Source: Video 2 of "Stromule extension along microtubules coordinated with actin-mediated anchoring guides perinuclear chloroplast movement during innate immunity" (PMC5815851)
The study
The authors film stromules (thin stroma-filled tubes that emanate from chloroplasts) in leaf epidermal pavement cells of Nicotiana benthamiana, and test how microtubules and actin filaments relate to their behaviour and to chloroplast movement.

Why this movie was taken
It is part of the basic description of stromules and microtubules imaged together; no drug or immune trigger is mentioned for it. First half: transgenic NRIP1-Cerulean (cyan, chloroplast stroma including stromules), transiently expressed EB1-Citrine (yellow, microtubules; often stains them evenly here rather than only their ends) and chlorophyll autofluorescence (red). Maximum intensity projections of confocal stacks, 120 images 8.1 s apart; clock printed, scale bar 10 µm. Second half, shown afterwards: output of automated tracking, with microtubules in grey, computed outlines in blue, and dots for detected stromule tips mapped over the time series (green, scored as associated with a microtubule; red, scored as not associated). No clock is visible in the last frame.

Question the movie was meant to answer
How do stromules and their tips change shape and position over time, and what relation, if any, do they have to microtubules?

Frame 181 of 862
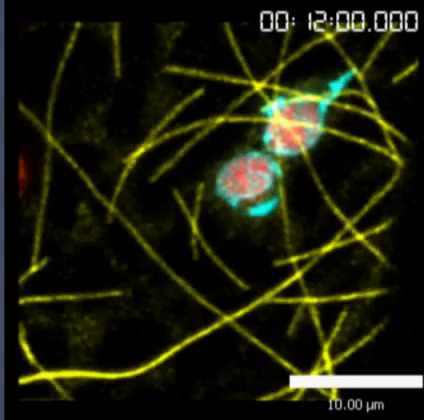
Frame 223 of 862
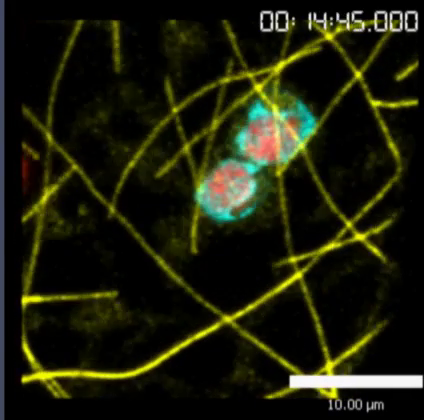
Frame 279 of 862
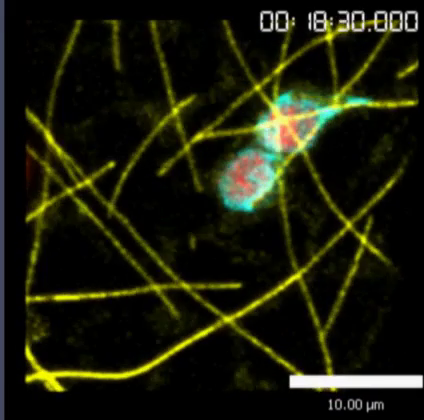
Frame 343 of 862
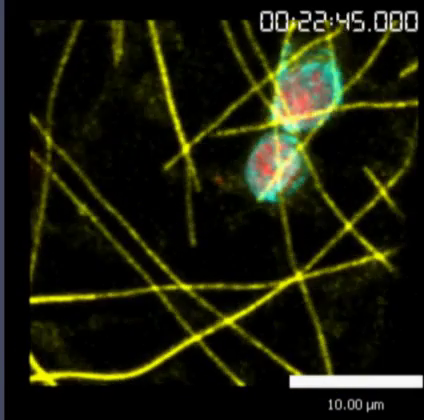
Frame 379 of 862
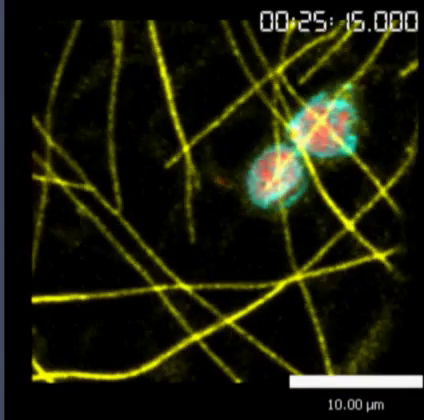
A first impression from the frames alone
Stromal horns appear to cup a rounded zone of cytoplasm or an unlabelled organelle. Seen: from about 11:30, and most clearly from 14:30 to 17:45, two stromal horns flank a dome-like recess with little chlorophyll or stroma but a weak, rounded haze of EB1-Citrine. At 22:45 thin stroma again borders a dim interior. The notes treat the horns as separate microtubule contacts. Inference: the plastid may instead wrap an organelle or cytoplasmic pocket whose surface shapes the horns, which could explain why many scores on this side are unassociated. Cup-shaped plastids and plastids closely apposed to peroxisomes or mitochondria are known from other work, but nothing here identifies the contents. A thicker layer of cytoplasm seen in projection is the main alternative.

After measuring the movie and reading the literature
Chloroplast may form a pocket around cytoplasm
In one filmed chloroplast, a rounded zone about 1.5-2 micrometres deep sits between two horns, hazy with microtubule-marker signal and faintly overlain by stroma, as if the chloroplast cupped some cytoplasm; what is inside, and whether it is really enclosed, cannot be told.

The tests that matter most cannot be run here: no z-slices and no organelle, cytosol or tonoplast marker exist in the files. Whether anything is enclosed, and what, is untested.

What is seen concerns one chloroplast in this movie. From about frame 171 it holds two stromal horns with a recess between them, and in frames 213-270 a rounded dome of weak EB1-Citrine haze fills the recess. The haze there is 71, against 14-53 in all other measured sectors and 2 far away. It is not spill from the stroma colour, being low on the bright right horn. Outside that window the excess is not special: neighbouring sectors match it in frames 172-212 and 271-290, and from frame 291 another sector is stronger.

The dome is not empty of stroma. Aligned averages show weak cyan over it in 3 of 3 windows, with green above red by the amount cyan predicts. But this level equals the 95th percentile of colour bleed elsewhere, the vacuole-side control had a shoulder in 1 of 3 windows, and an outer rim was clear in 1 of 3. Thin stromal arcs bound a dim gap in 8 of 8 sampled frames from 341 to 405, measured without an arc-free control.

A related void, about 1 µm wide inside a stromal rim, appears in 1 of 5 other movies, in one chloroplast of Video 1. Its yellow content was below its surround in 2 of 6 early sampled frames and above it in 9 of 9 later ones, so it does not argue consistently for an organelle.

My preferred reading, by inference, is a broad, chlorophyll-poor protrusion with thick edges partly covering a wedge of cytoplasm, about 0.5 likely. Thick cytoplasm merely projected over a two-beaked chloroplast is a serious rival at about 0.32. The idea that contents shape the horns has no support: the left horn sits on a microtubule crossing and the right horn later extends onto one. The recess and right horn hold only about 26-31% of red-dot pixels, and the authors already relate such dots to microtubule-independent protrusions.

The paper's Fig. 1 shows this movie without comment on the recess. The nearest work, PMC9920391, shows stromal extensions sequestering cytoplasm and a peroxisome by electron microscopy; a review describes alpine pockets. What remains new is a possible live example in an epidermal cell. Original z-stacks would decide it. The printed clock disagrees with the stated 8.1 s interval, so durations are uncertain.

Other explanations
1. Thick cytoplasm projected over an ordinary two-beaked chloroplast, with no covering (about 0.32). For: halo all round the plastid, stronger haze in other sectors at later times, haze patches elsewhere, and the shoulder on the vacuole side in frames 251-263. Against: weak cyan over the dome in 3 of 3 windows and later thin arcs.
2. An unlabelled organelle cupped by the plastid (about 0.13). For: the Video 1 void is the size of a mitochondrion or peroxisome, and yellow inside is below the surround in 2 of 6 sampled frames from 272-302 (278: 40 against 110; 290: 33 against 86). Against: in the other 4 of 6 it is equal or higher (two probably lie on a microtubule), and in 9 of 9 from 326-374 it is higher; the Video 2 dome is filled with haze. Projection could hide a small organelle, so this is not excluded.
3. Display bleed, compression or blur only (about 0.05). For: the veil is dim and within the upper tail of bleed. Against: the haze persists through many frames and the dome shape is visible by eye.
That contents shape the horns is untested. The left horn is on microtubules, and the right horn later extends onto one (frames 269-281, 711).

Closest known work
Nearest: PMC9920391 (opened by passages): stromal extensions sequester cytoplasm and organelles, including a peroxisome, in stressed Bienertia and Arabidopsis, and older tobacco cases are cited. Same: stroma surrounding cytoplasm. Differs: fixed electron microscopy, stress or senescence, mesophyll, mostly smaller structures linked to autophagy. Left as new: at most a live view, in a N. benthamiana epidermal cell, of one larger hazy recess changing over minutes, enclosure unproven.
PMC4719081 (opened by passages): review; alpine protrusions are broad, grana-free and occasionally form pocket-like structures with mitochondria and microbodies. Differs in species, tissue and fixation.
PMC5098225 (opened by passages): broad thylakoid-free protrusions near peroxisomes and mitochondria, dynamic; no live pocket in passages read.
PMC11094753 (opened by passages): epidermal cytoplasm is about 100 nm thick away from organelles, with few thicker pockets; organelles climbing on plastids are rare. Context only.
PMC5815851 (source, opened): beaks and non-associated protrusions; no pocket in passages read.
PMC10726010 (not opened, abstract only): plastid-ER contacts and plastid shape.

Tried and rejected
Bleed of Cerulean into yellow: rejected, yellow is low on the bright right horn. Haze as a uniform halo: rejected for frames 213-270 only; later another sector is stronger. A clean dark organelle silhouette in the Video 2 dome: not found. Most red dots explained by the pocket: rejected, roughly 26-31% of red-dot pixels lie in that box, and other red dots follow retractions (Fig. 1E). The automatic void finder in Video 1 finds no deep minimum in most frames from 380 on (60-78), and in frames 272 and 284 probably lands on a microtubule. Not run, no calls left: an arc-free control for the rim search, and per-frame sampling of Videos 3, 4, 8 and 10.

